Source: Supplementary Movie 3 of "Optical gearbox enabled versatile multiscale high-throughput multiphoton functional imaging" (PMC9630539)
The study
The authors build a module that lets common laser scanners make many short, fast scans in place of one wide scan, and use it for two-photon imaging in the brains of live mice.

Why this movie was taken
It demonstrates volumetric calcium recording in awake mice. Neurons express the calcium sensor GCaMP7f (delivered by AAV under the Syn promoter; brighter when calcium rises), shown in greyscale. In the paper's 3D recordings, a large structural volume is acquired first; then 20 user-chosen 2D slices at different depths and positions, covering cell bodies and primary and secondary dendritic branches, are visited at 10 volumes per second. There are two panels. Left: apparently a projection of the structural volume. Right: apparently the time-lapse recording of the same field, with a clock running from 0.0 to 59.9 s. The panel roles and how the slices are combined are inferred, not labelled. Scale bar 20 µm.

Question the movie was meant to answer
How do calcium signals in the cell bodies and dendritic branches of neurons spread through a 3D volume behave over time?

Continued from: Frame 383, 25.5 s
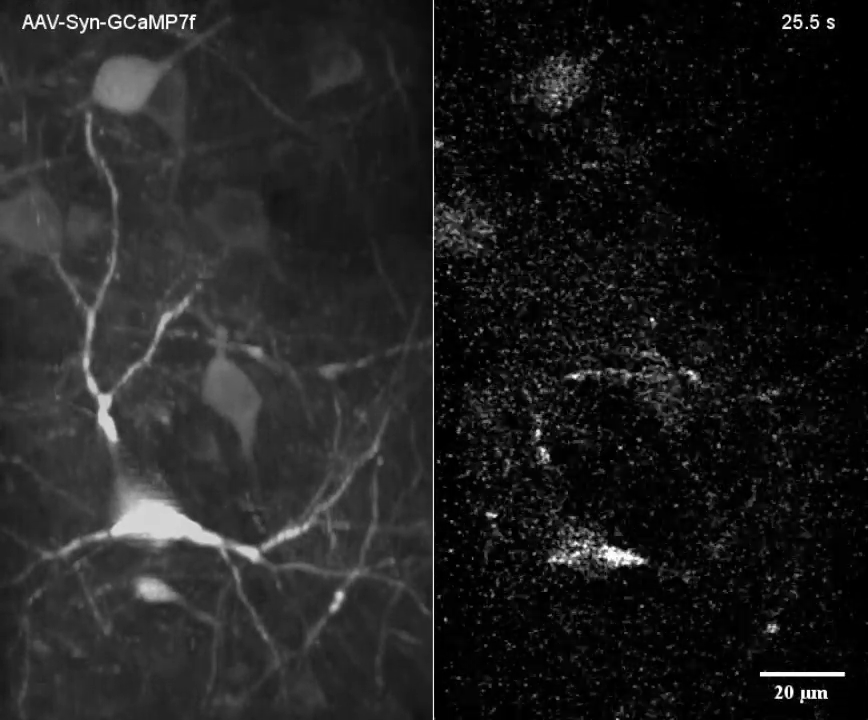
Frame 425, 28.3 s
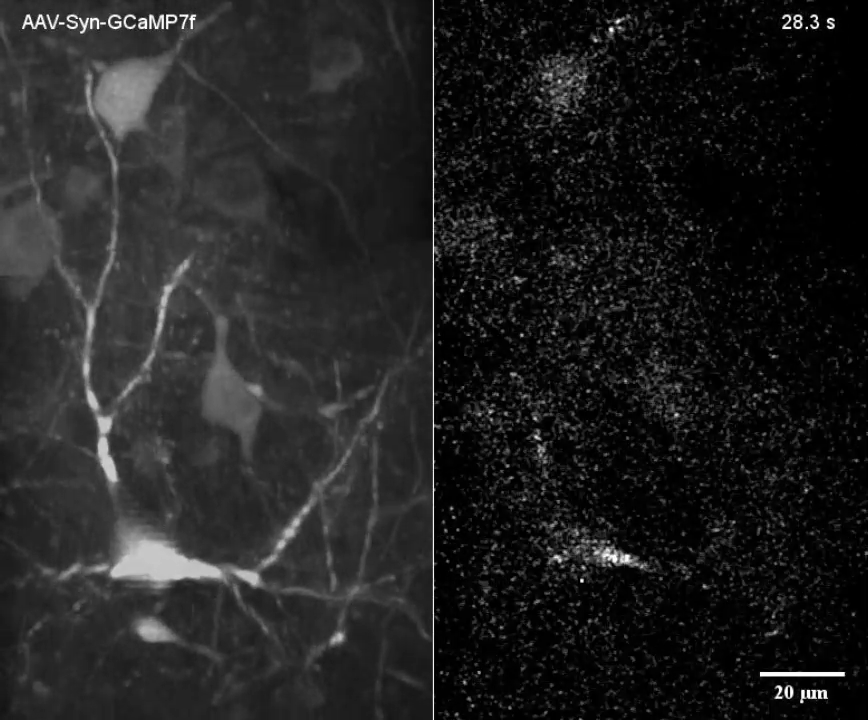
The sampled network is returning toward rest: calcium clearance continues and no soma shows a new burst. The second neuron's soma fades from a grainy patch to near background by about 28 s. The strong neuron's soma and trunk base also lose brightness, although the soma is still the brightest structure. Because the uppermost soma holds steady, a general loss of signal is unlikely. The strong neuron's slow tail probably reflects its large soma emptying after long firing, perhaps with occasional spikes slowing the fall.

Isolated neurites still flash. A beaded process beyond the strong neuron's soma rises and falls within about a second around 25.9 s, overlapping with the arched process, which fades over 26–27 s. Short processes beside the trunk show near 27.2 s. These overlaps suit separate brief calcium signals in different neurites; sideways movement is too small to explain them, though a passing axial shift would look similar.

The process leaving the uppermost soma begins to brighten at about 27.3 s and is clearly beaded by 28.3 s, without a matching somatic rise. Its build-up over a second suggests dendritic calcium entry rather than noise. The middle soma stays faint throughout.

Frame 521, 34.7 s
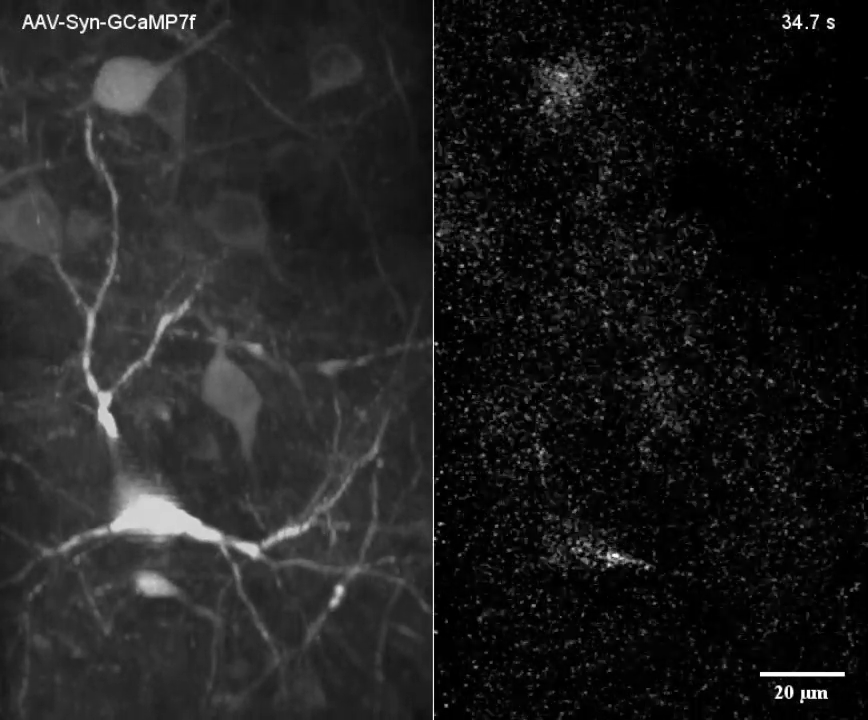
The sampled neurons are now mostly quiet: leftover calcium is clearing and no soma shows a convincing new burst. The strong neuron's trunk base thins to scattered spots, and its soma dims gradually until little more than the narrow side leading into the lateral dendrite stands out at 34.7 s. So slow a tail exceeds GCaMP7f's own decay, suggesting occasional spikes, slow clearance or a raised resting level. The second neuron stays near background.

The process leaving the uppermost soma stays bright for several seconds, strongest near 29.8 s, half down by about 31.5 s and nearly lost by 34 s, while that soma holds steady. Such a long, smooth course favours repeated local calcium entry over noise, although a slow depth change could contribute. A thin neurite sweeping toward the middle soma flashes for under a second near 29.2 s.

From about 31.8 s a short, beaded segment beyond the middle soma and a spot at that soma's lower tip brighten together, peaking at 33.2 and 32.7 s and fading by 35 s. The middle soma itself does not rise. Two separated structures rising together could share input or a parent cell, though an axial shift remains possible.

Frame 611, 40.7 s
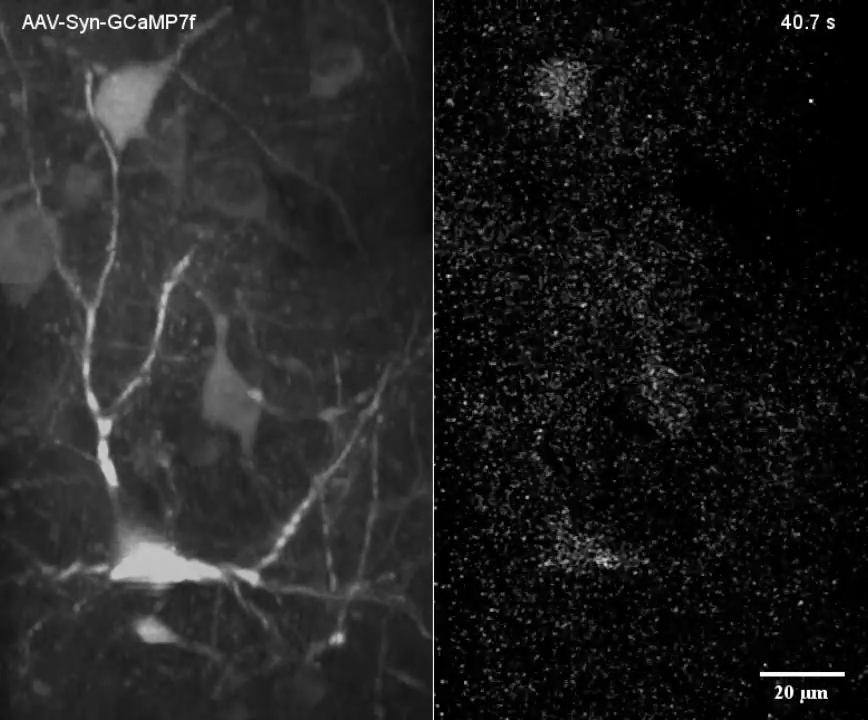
The quiet sampled network has one short episode of dendritic signal, probably not in the strong neuron, then returns to near rest. From 37.2 s a curving dendrite and a straight descending branch brighten, peaking at about 38.1 s, and a further branch runs beneath the strong soma; they are half gone by 38.6 s and lost by about 39.7 s. These follow the paths of the curving dendrite and descending branch seen in the first two seconds: the curve bows away from the strong neuron's lateral dendrite and the branches meet just beyond its soma's narrow tip. They probably belong to an unsampled neuron whose tree passes there. The strong soma brightens only slightly, where this tree crosses it, and its apical fork stays dark.

A long curving neurite past the uppermost soma follows, peaking near 38.6 s along the path it took at 6 s and fading by 40 s. The half-second lag suggests a second cell, perhaps with shared input. Reappearance along fixed paths favours recurring calcium signals over drift.

Earlier, a patch at the field's edge, distinct from the second neuron's soma, glows briefly around 35.2 s; movement of about 0.7 µm then could contribute. The uppermost and middle somata hold steady.

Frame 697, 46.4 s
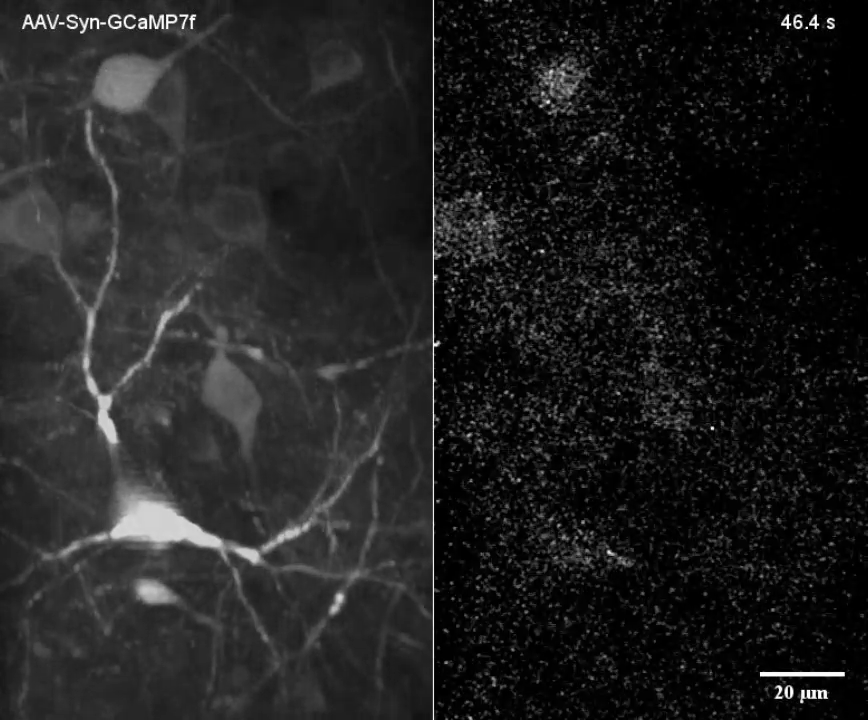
The second neuron, at the field's edge, is starting a new calcium rise, its first clear one since about 21 s. Its soma is indistinct from background at 45.5 s, starts climbing at about 46.1 s and stands out as a grainy patch at 46.4 s, while the uppermost soma keeps its position and brightness. A few spikes opening somatic calcium channels could do this within a second. It is weaker than the earlier burst, but the short dendrite leaving the soma's far side is just beginning to show with it, which favours spikes spreading into the tree.

Before that, the somata stay near rest while several neurites flash for about a second each: a small branched cluster beside the strong neuron's soma near 42.0 s, a long, beaded neurite on the side opposite the second neuron near 43.6 s, and a thin vertical process near 44.4 s. Their different times suggest separate brief calcium signals in unsampled cells, though some drift through the slices cannot be excluded.

The strong neuron's soma dims further by 46.4 s, leaving a small spot where the lateral dendrite begins, consistent with its residual calcium still clearing.

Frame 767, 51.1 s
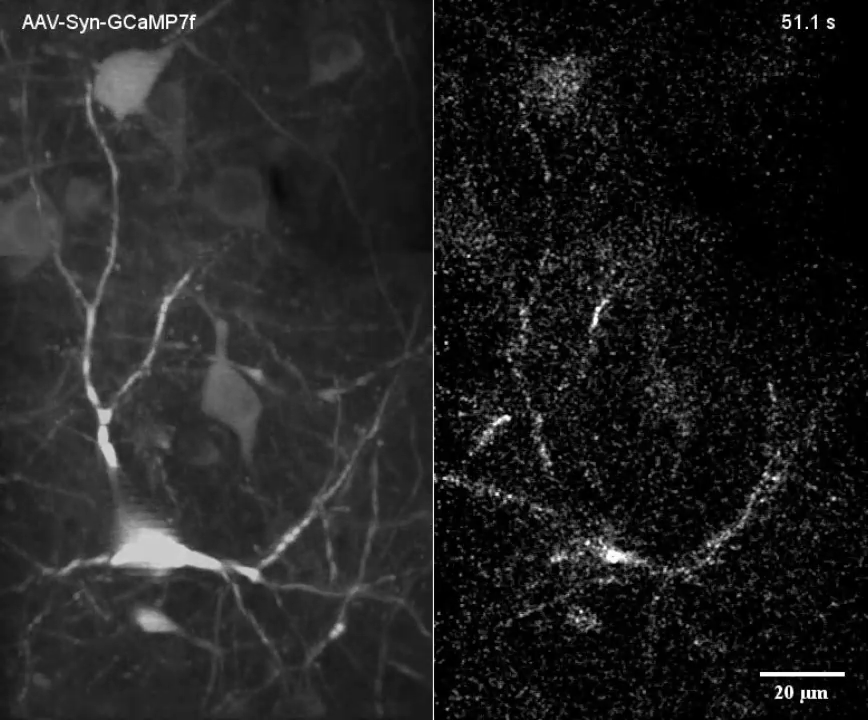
Three cells take turns, ending with the strong neuron starting a second cell-wide calcium rise. The second neuron's soma peaks at 46.8 s, with a short dendrite bright beside it until about 47.5 s, and is half down by 48.1 s: a weak burst.

The small neuron beneath the strong soma follows, rising from 46.5 s to a peak at 47.3 s. Thin processes light up with it, one running up past the strong soma and others descending. The same ascending and trailing processes accompanied its rise near 12–13 s, so this is a repeated cell-wide event, not drift. Its processes fade within about a second; its body is still partly raised at 51 s. Far-side neurites brighten briefly near 47 s, suggesting some shared drive.

A patch near the oblique dendrite's tip brightens at 50.0–50.3 s. The strong neuron's soma, trunk, oblique and lateral dendrites then start up together at 50.4–50.6 s, as back-propagating spikes would produce. The patch may be a local event in this cell or another's neurite. The short process beside the trunk and the longer neurite reaching toward the soma return, as they did near 11 s, and the separate curving dendrite lights up alongside the lateral one.

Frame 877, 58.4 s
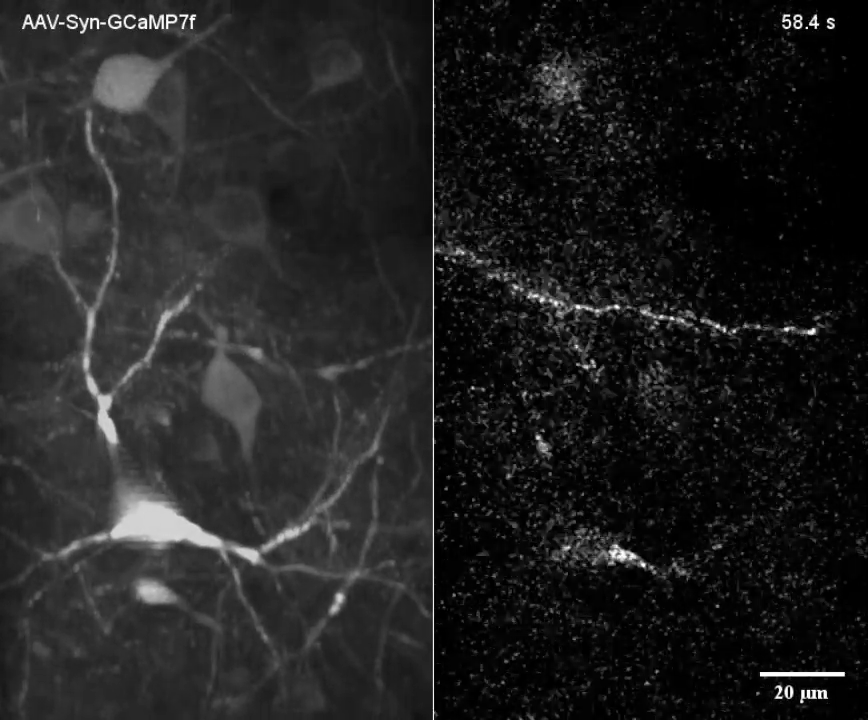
The strong neuron completes a second cell-wide calcium rise and then clears it. Its soma, apical trunk, both fork branches, oblique, lateral and descending basal dendrites all peak near 52.2 s, most simply because a burst of spikes back-propagated through the tree. The short process beside the trunk and the longer neurite reaching toward the soma stay visible until about 53 s.

The rise is smaller than the first and has no multi-second plateau, so firing was probably briefer. Thin outer branches are half down by about 53 s, the descending, fork, oblique and proximal lateral dendrites by 53.7–54.2 s, and the trunk only by 56.4 s; the soma still holds nearly half of its rise at 58.4 s. This repeats the earlier order, fine branches before thick compartments. The small neuron beneath the soma fades by about 54 s.

A long, beaded neurite then lights up along roughly 90 µm, starting at 57.3 s, half risen by 57.7 s and at its peak by 58.4 s, with no matching somatic rise. A process slanting from it toward the middle soma rises with it and is probably its branch. A spike in an axon or dendrite of an unsampled cell could fill it this way. The uppermost soma shows no clear transient.

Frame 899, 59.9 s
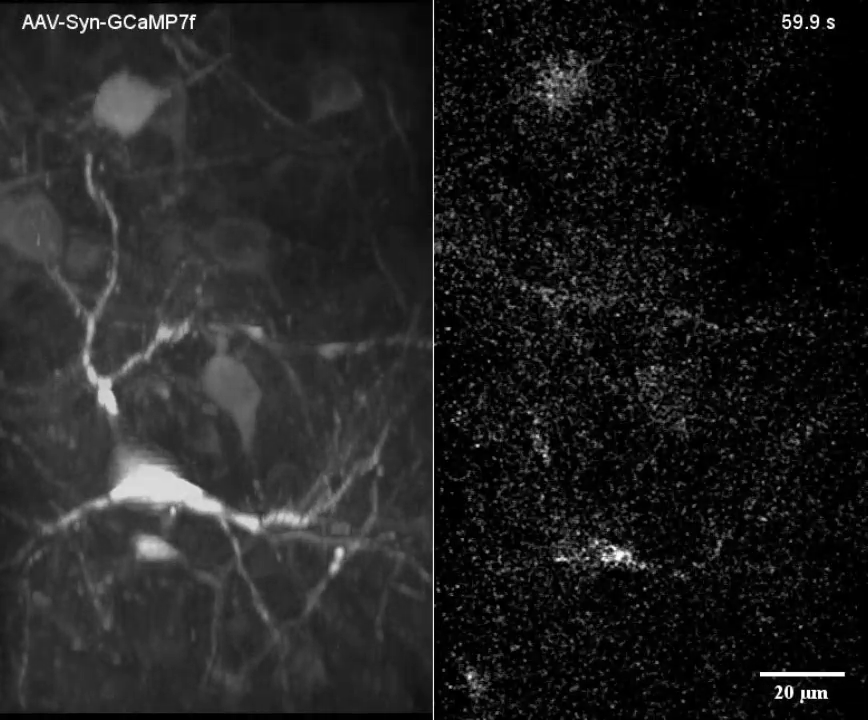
The long neurite is clearing a brief calcium rise, as pumps and exchangers outpace entry. It dims in place along its whole length, half down by about 59.2 s and reduced to broken traces at 59.9 s. That gradual, uniform fade suits GCaMP7f's decay after a spike or short burst and makes a depth shift less likely as the main cause. The process slanting from it toward the middle soma fades in step, as a branch of the same neurite would. The parent cell remains unidentified, and no soma rises clearly.

On the strong neuron's basal side, a small spot appears at about 58.7 s, is brightest around 59.3 s and then begins to fade. It was faintly visible in the same place at 52–54 s, so a short local calcium rise in a process crossing the slice is probable, though drift remains possible.

The strong neuron's soma flickers in outline, probably from noise and slight movement, and stays above its resting level as residual calcium clears. The uppermost soma holds steady. The recording thus ends near rest, having shown both cell-wide rises and signals confined to single neurites.

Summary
Neurons combine synaptic input in their dendrites and fire from near the soma. Spikes open calcium channels and can back-propagate into branches, where GCaMP7f reports calcium until pumps and exchangers clear it. The sampled somata began near rest, while neurites apparently from other cells showed brief signals (1.1, 2.7 and 6.3 s). The strong neuron's soma and dendritic tree began rising together at about 6.4–6.8 s, climbed to a peak near 12 s and, from 13.3 s, lost signal in thin branches first (most gone by about 20 s), probably after repeated firing. A small neuron beneath it fired at 11.9–12.9 s. A second neuron, at the field's edge, rose at 20.8–21.5 s together with neurites on the opposite side. Quieter tens of seconds followed, with neurite signals such as a separate curving dendrite at 37–39.7 s. The second neuron rose weakly at 46.1–46.8 s, the small neuron again at 46.5–47.3 s, and the strong neuron at 50.4–52.2 s. A long neurite brightened alone at 57.3–58.4 s. By 59.9 s the sampled cells were again near rest.

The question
Partly answered. Calcium signals were intermittent and mostly cell-specific. In the strong neuron, soma and branches rose together within a few tenths of a second, stayed raised for seconds, then did so again more briefly; decay was staggered both times, thin branches before trunk and soma (13.3–26 s; 52.2–58 s). Many neurites brightened without a visible somatic rise, and several did so again along the same paths: the curving dendrite (1.1, 38.1, 51.4 s) and the far-side branching group (6.4, 21.9, 47 s). The movie does not establish where signals started or which way they travelled: spikes outrun 10 volumes per second, many neurites lack identified parents, and there is no voltage recording. Sideways movement was under about 0.7 µm, so it explains little, but axial movement cannot be measured here and could mimic some thin-process events.

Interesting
First, the strong neuron's calcium climbed for about six seconds and its soma took tens of seconds to dim, far beyond the sensor's own half-decay of about 0.28 s (PMC10060165). Prolonged firing is likely; slow clearance, calcium buffering by abundant sensor or a near-saturated display could contribute. Moderate confidence; simultaneous electrical recording, with fluorescence traces at different expression levels, would test it.

Second, the second neuron and opposite-side neurites began within about 0.2 s of each other near 20.8 s. The same branching neurites were active at 6 s without that soma, so they are probably another cell's, and shared network drive is likelier than one cell's arbor. Likewise, two neurites beside the strong neuron joined both of its rises (about 11 and 51 s). Moderate confidence; tracing the neurites and recording locomotion, pupil size and a calcium-insensitive red marker would test it.

Third, the uppermost soma is evenly filled in the structural volume yet shows no clear transient, only a slow upward drift of about a fifth over the minute. It might be silent, a different cell type, or overexpressing sensor that has entered its nucleus; in other work nucleus-filled neurons respond less (PMC9699699). Low confidence; longer recordings with evoked spikes, then staining for cell type and nuclear sensor, would help.

